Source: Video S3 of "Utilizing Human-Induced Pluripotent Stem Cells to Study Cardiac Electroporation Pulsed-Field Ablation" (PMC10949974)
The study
The authors grow cardiomyocytes derived from a healthy-control human induced pluripotent stem cell line as circular sheets, apply pulsed electric fields through two needle electrodes, and use optical mapping to test how this changes electrical activity.

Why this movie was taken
It belongs to the experiments on targeting arrhythmia. Sheets were plated at lower cell density, focally or diffusely, to favour abnormal rhythms; this one appears to be a recording before ablation. A single panel shows the whole sheet from above on a black background. Colour shows a voltage-reporter signal (FluoVolt dye or ArcLight protein; which one is not stated), from black through red to orange and pale yellow; brighter presumably means more depolarized. Mapping was at 37°C with blebbistatin, which suppresses contraction. The camera ran at 260 frames/s; playback speed is unknown. Sheets are about 0.5–1.5 cm across; no scale bar or clock is visible.

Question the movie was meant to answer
Where does electrical activity travel across this sheet, and does its pattern repeat or change over time?

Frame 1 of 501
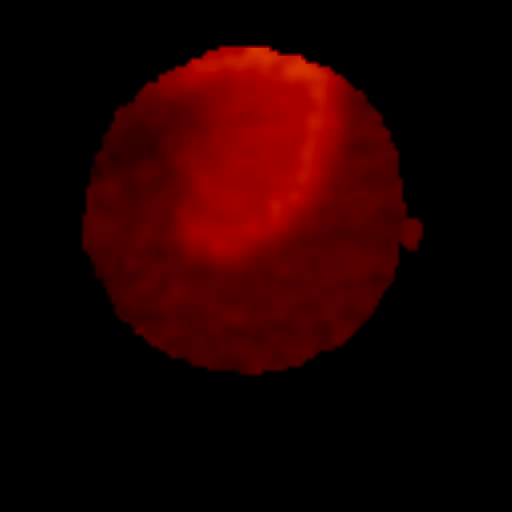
The sheet is a layer of human iPSC-derived cardiomyocytes that conducts as one electrical tissue. In such cells, sodium and calcium currents drive depolarization, gap junctions pass current to resting neighbours, and potassium currents then repolarize the membrane. Each cell is refractory until it recovers, so a wave normally sweeps through once and dies at the rim. Sparse plating weakens coupling and can slow or block conduction locally, which lets a wave turn around and re-enter tissue that has recovered. Blebbistatin suppresses contraction, so changes in the voltage reporter should mostly reflect membrane potential. The recording tests whether activity spreads from a focus or circulates, and whether its path repeats.

The sheet is already partly excited. Depolarized cells form a broad tongue from one stretch of rim into the interior, while most of the remaining tissue is dim, so probably near rest or recovering. The reporter is strongest at that rim and along the tongue's flank facing the small nub on the sheet's edge. The opposite flank fades more gradually into the dimmest cells, as a repolarizing tail might. The tongue ends inside the sheet, which would suit a turning wave, but one frame cannot give direction or separate re-entry from a focal beat.

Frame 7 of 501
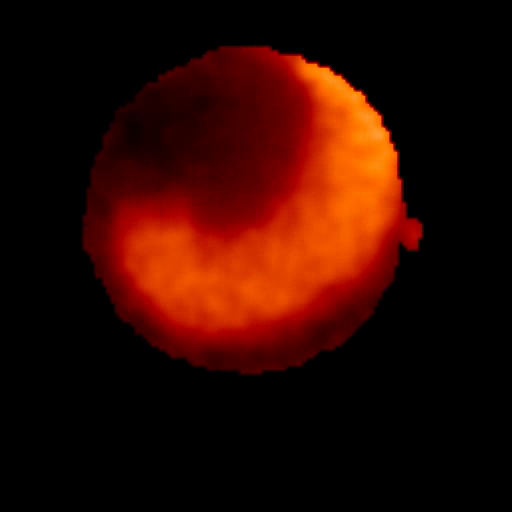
The cardiomyocytes are conducting a curved wave that now looks like it is starting to turn. Its leading edge was the flank facing the nub: from there excitation spreads outward to the nub-side rim and across the lower sheet, each newly depolarized cell probably bringing its neighbour to threshold through gap junctions. At the nub-side rim the wave runs out of tissue. Its inner end instead spreads toward the opposite rim and begins to bend back beside the dimmest cells, giving a clockwise sense.

Behind it, the tongue's interior and its original stretch of rim steadily dim, consistent with repolarization. The inner border of the excited band hardly moves, because the cells just outside it fired within the first few frames and are still depolarized. The signal jumps sharply across that border, although the cells on its two sides fired only a frame or two apart. Part of the jump is therefore probably display or filtering, not weaker depolarization in the tongue.

A hooked end suits re-entry, but proof requires the wave to re-excite the recovering region.

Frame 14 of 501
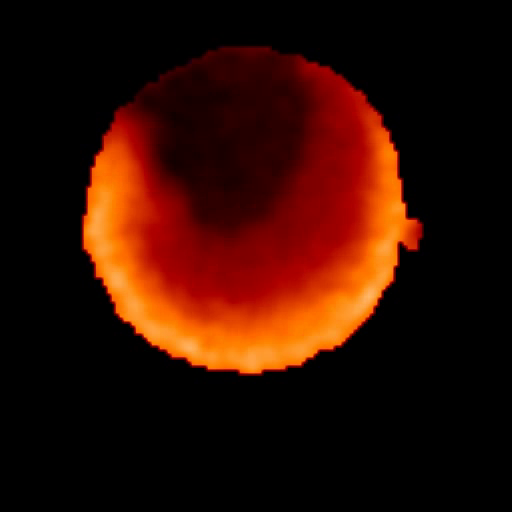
The wave has run out of excitable tissue around the nub side and lower rim, while its opposite end keeps travelling clockwise along the rim. The outward front has depolarized cells down to the edge, including, more weakly, those of the nub, and can go no further there. The surviving end reaches the far rim and climbs it, so it now flanks the dimmest region. About halfway between the sheet's centre and the far rim, the inner end of this front hardly advances while its rim end sweeps far. This suggests pivoting, perhaps because the cells there are still refractory or poorly coupled.

Repolarization follows in the order of excitation: the interior and the tongue's original rim fade first, leaving the strongest depolarization as a rim-hugging crescent. Faded cells remain brighter than the dimmest tissue, so they have probably not fully recovered. That dimmest tissue darkens further, presumably becoming excitable ahead of the climbing front. The clockwise turn is now clearer, but the circuit is not yet closed.

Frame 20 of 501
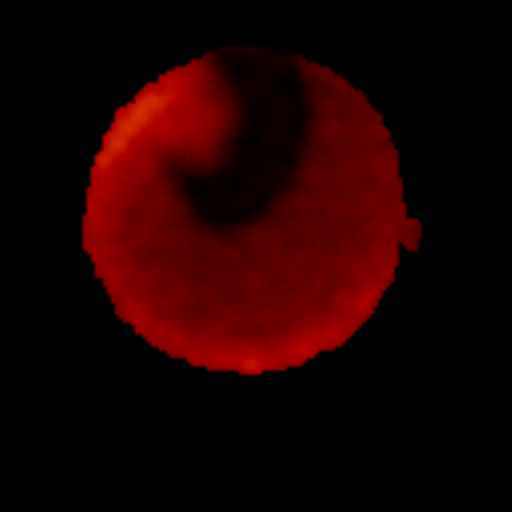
The wave has re-entered the dimmest tissue, so these cells had recovered enough to fire again. It advances clockwise along the far rim and bulges inward as a rounded lobe, which now reaches about a third of the sheet's width in from the rim. The signal in the lobe is weaker than it was along the lower rim, perhaps because sodium and calcium channels there have only partly recovered, because sparse cells give less signal, or because of the display.

The lobe leaves a sharp notch of unexcited cells behind its inner end, and the wave pivots at or close to this notch. The pocket toward the centre stays dim beside brighter neighbours, but that border is not a stalled front. The pocket was the tip of the tongue at the start: its cells fired first, passed excitation outward to those neighbours within a few frames and have repolarized ahead of them. The border therefore marks the wave's back, and it needs no line of conduction block.

Elsewhere the crescent repolarizes, lower rim last, though part of this dimming is abrupt and sheet-wide and may reflect signal processing. A strip of dim tissue still separates the front from the tongue's original rim, so the circuit is not closed.

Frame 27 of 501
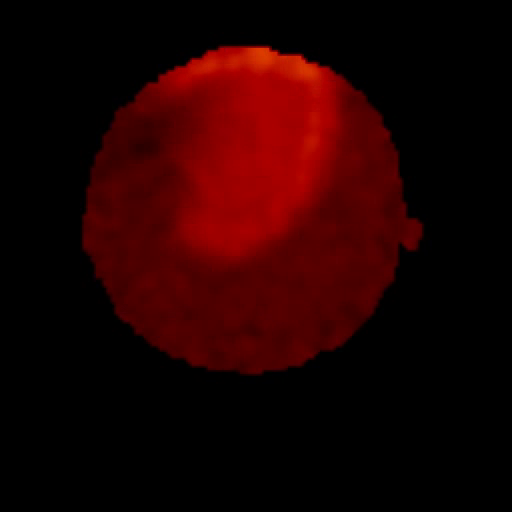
The wave has closed its circuit, supporting re-entry over a single focal beat. The lobe sweeps clockwise through the remaining recovered tissue, narrowing it to a thin crescent and then consuming it, and reaches the tongue's original rim and interior. The resulting excited tongue again meets the rim there, with its strongest depolarization at the rim and along the nub-facing flank, much as at the start. These cells have fired twice, and one turn takes about 26 movie frames.

The central pocket fires as the lobe reaches it, and the tongue's tip then passes outward across the pocket's border into the lower sheet without an obvious delay. Cells on the two sides of that border are therefore coupled, and the border was the repolarizing back of the previous pass. The notch remains the likely pivot, with the tip now spreading beneath it.

Behind the wave, the far-rim cells where the lobe began are now among the dimmest, so probably repolarizing. An abrupt dimming of most of the sheet midway may be processing, so brightness across it is not a safe measure of recovery.

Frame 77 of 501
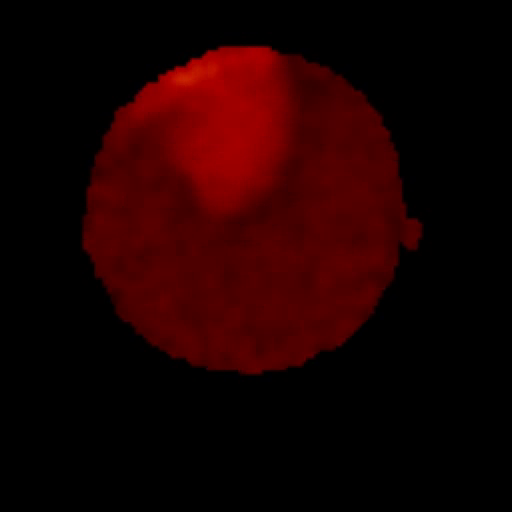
The sheet is sustaining a stable re-entrant wave, which has made almost two more clockwise turns since the last note. The tongue ends deeper inside the sheet at frame 27 than it does now only because this turn is about two frames less advanced. One turn still takes about 26 frames, and at matching phases the front has almost the same outline.

The front again sweeps the nub side and lower sheet, climbs the far rim and pushes in a lobe beside the notch. The point it turns around wanders by only about 2% of the sheet's diameter, so the pivot at the notch is firmly held. A small sparse or poorly coupled patch could anchor it there, but a purely functional core of refractory cells could look the same.

Ahead of each lobe the band of recovered tissue narrows but stays excitable, so the wave does not catch its own tail and die. The lobe's weaker signal also recurs each turn, which argues against a chance fluctuation and fits a regional or phase-dependent cause, possibly including processing.

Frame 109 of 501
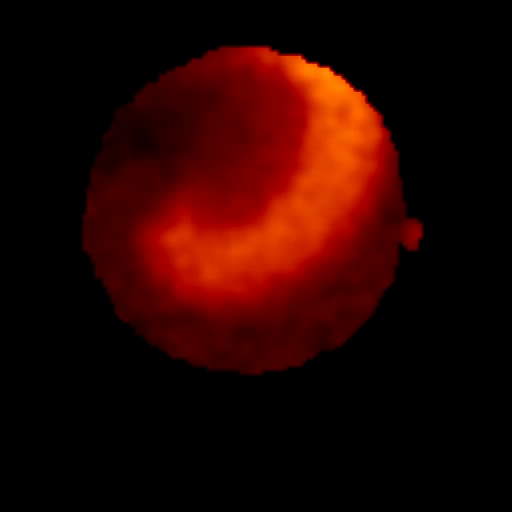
The re-entrant wave completes another clockwise turn and starts the next, with no sign of slowing, drifting or breaking up. The front now descends from the tongue through the nub side toward the lower rim. Between these two notes it passed through this same phase once already, 26 frames ago, with almost the same outline. The period of about 26 frames therefore holds.

The tongue's cells dim within about 11 frames, then stay dim for a similar time before the lobe re-excites them. If dimness reflects recovery, the sheet has a sizeable excitable gap, which would help the circuit resist small delays. Such a gap is expected around an anchoring patch, but freely turning rotors also depend on one (PMC5509676), so it does not identify the cause. Cells around the notch never depolarize strongly, as expected near a pivot, although blurring of opposing phases could also weaken their signal.

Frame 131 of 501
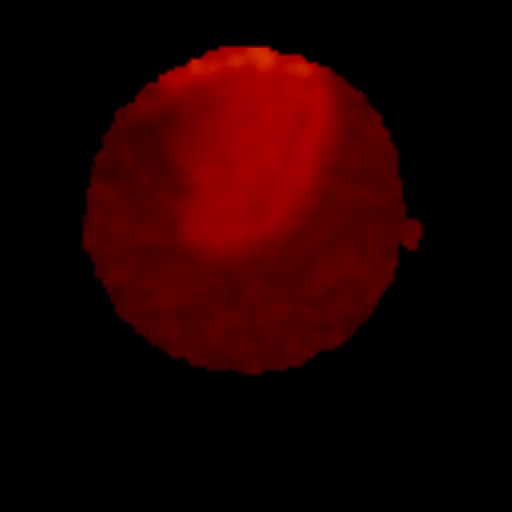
The sheet's re-entrant wave has nearly finished another clockwise turn, with no new focus and no break in the front. It excites the nub side and lower rim almost together because it spreads outward as a broad arc. Its surviving end then climbs the far rim, curls around the notch and closes on the recovered crescent. The tongue is back in the position noted four turns ago, with the rim and nub-facing flank again strongest, so the circuit and its 26-frame period persist.

The cells ahead of the lobe have stayed dim for many frames before firing, which makes incomplete sodium or calcium channel recovery a less likely cause of its weak signal than I suggested. The weak region also ends along the line where the wave stands at one moment of the turn, and that line runs to the pivot. A patch of sparse cells would be unlikely to have that outline, so phase-linked processing is the stronger candidate. Matching phases look alike but differ slightly in brightness and texture, so this is not one cycle played in a loop, and the steady period belongs to the sheet.

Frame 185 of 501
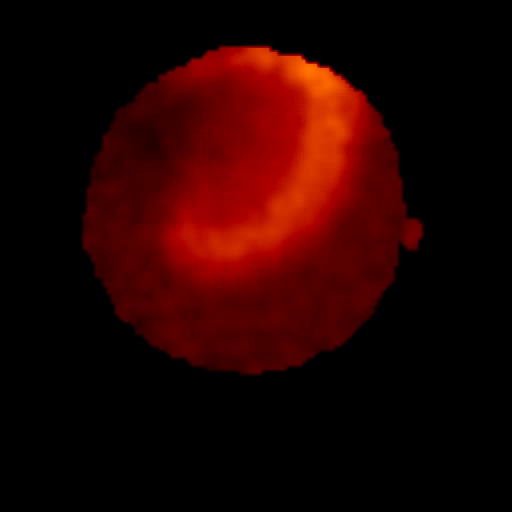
The sheet remains in re-entry: the wave has made two more clockwise turns and gone a little further. The strongly depolarized band along the tongue's nub-facing flank is only a later phase of the turn, and an almost identical band was there 26 frames earlier. The pivot, outline and period have not visibly shifted, and no competing focus appears.

The lobe crosses the sheet at roughly the same speed as the front heading for the lower rim, despite its weaker signal. Conduction normally slows when sodium channels are poorly recovered or coupling is weak, so this is further evidence that the weak signal is not a sign of failing excitability.

The lower-sheet cells never look as dim as the pocket ahead of the lobe, yet they fire strongly each turn. Their higher baseline is therefore more likely a display or filtering effect than incomplete repolarization, and dimness is only a rough guide to recovery, which weakens my estimate of the excitable gap.

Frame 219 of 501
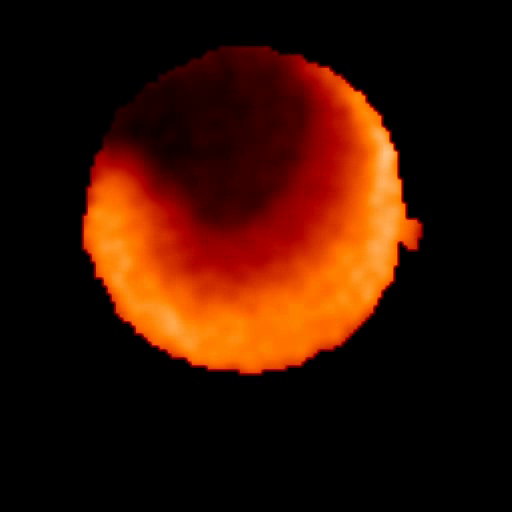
The re-entrant wave completes another clockwise turn and begins the next. It has now depolarized the lower sheet, is reaching the end of the nub side and is climbing the far rim. The same phase occurred 26 frames earlier with almost the same outline, so the circuit has not visibly drifted.

Most of the border with the dim central pocket is not a stalled front but the wave's back: the pocket fired about 13 frames ago and passed excitation outward into the lower sheet. Only at the notch does the rim-climbing front meet cells it cannot enter. Cells on the two sides of the notch fire about half a turn apart, and each stays clearly depolarized for roughly a third of a turn, so those ahead are probably still refractory although they look dim. That explains the detour without needing a scar, although sparse coupling could help.

If every camera frame were shown, a turn would last about 100 ms and each cell would stay above half height for only about 35 ms. Healthy-control human iPSC-derived sheets in another study had a refractory period near 250 ms (PMC8262308), and rotors in human stem-cell-derived atrial sheets took about 310 ms per turn (PMC5509676). Frames were therefore probably skipped.

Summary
The cardiomyocyte sheet sustains one re-entrant excitation wave. Depolarized cells presumably bring neighbours to threshold through gap junctions, while refractoriness behind the front keeps it moving one way. At frame 1 excitation forms a tongue from the rim into the interior. By frame 14 it has spread through the nub side and lower rim and is climbing the far rim as the tongue repolarizes. Around frame 20 it re-enters the recovered tissue as an inward lobe, and by frame 27 it rebuilds the tongue, closing the circuit.

The same clockwise turn then repeats about every 26 frames, a little over eight times by frame 219 and nearly twenty times by frame 501. One pivot persists throughout, about halfway between the sheet's centre and the far rim, without break-up or a competing focus. The front crosses the lobe and the lower sheet at the same speed, about 4% of the sheet's diameter per frame. Each cell stays above half height for about 9 frames, a third of a turn, so cells with time to recover lie ahead of the front.

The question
The movie answers this clearly. Activity travels clockwise from the tongue through the nub side and lower sheet, up the far rim and back to the tongue, pivoting at the notch inside the far rim. Frames 1, 14, 20 and 27 show one circuit. Frames 77 and 131 catch nearly the same phase of later turns, and frame 219 matches frame 11. The path repeats, but the rate changes slightly: a turn shortens gradually from about 26.3 frames at the start to about 25.2 at the end, roughly 4%. The movie does not show what holds the pivot or how the rhythm began. Without a clock its true rate is unknown; at 260 shown frames per second a turn would take about 100 ms, well below the refractory period near 250 ms measured in other healthy-control human iPSC-derived sheets (PMC8262308), so frames were probably skipped.

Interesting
1. The pivot stays at the notch for nearly twenty turns, wandering by about 2% of the sheet's diameter for most of them. Sparse or poorly coupled cells could anchor it, or refractory cells could form a functional core. I am confident of the stability, but not of the cause. In a mouse atrial cell line, re-entry never returned to the same place after activity was stopped and restarted (PMC6004038), so the same test here, with staining of this spot for nuclei, connexin 43 and troponin, would help separate these.

2. The upper pocket and tongue look dimmer than the rest of the sheet, both at rest and when excited. The edge of this dim region follows the position of the wave at one moment of the turn and runs to the pivot, and excitation crosses its lower edge freely. A display or filtering effect is therefore more likely than sparse cells or conduction block. Unfiltered voltage traces would settle this, and premature stimuli at different phases would measure the excitable gap.

3. The rotation speeds up by about 4% while the pivot stays put. Faster recovery, a shrinking core or a small temperature change could each do this, and the movie cannot choose. Peak brightness does not alternate from turn to turn; it rises slowly late in the movie together with the resting level, which is probably baseline drift. Recording voltage with calcium for longer, at monitored temperature, would show whether action potentials shorten as the turn does.

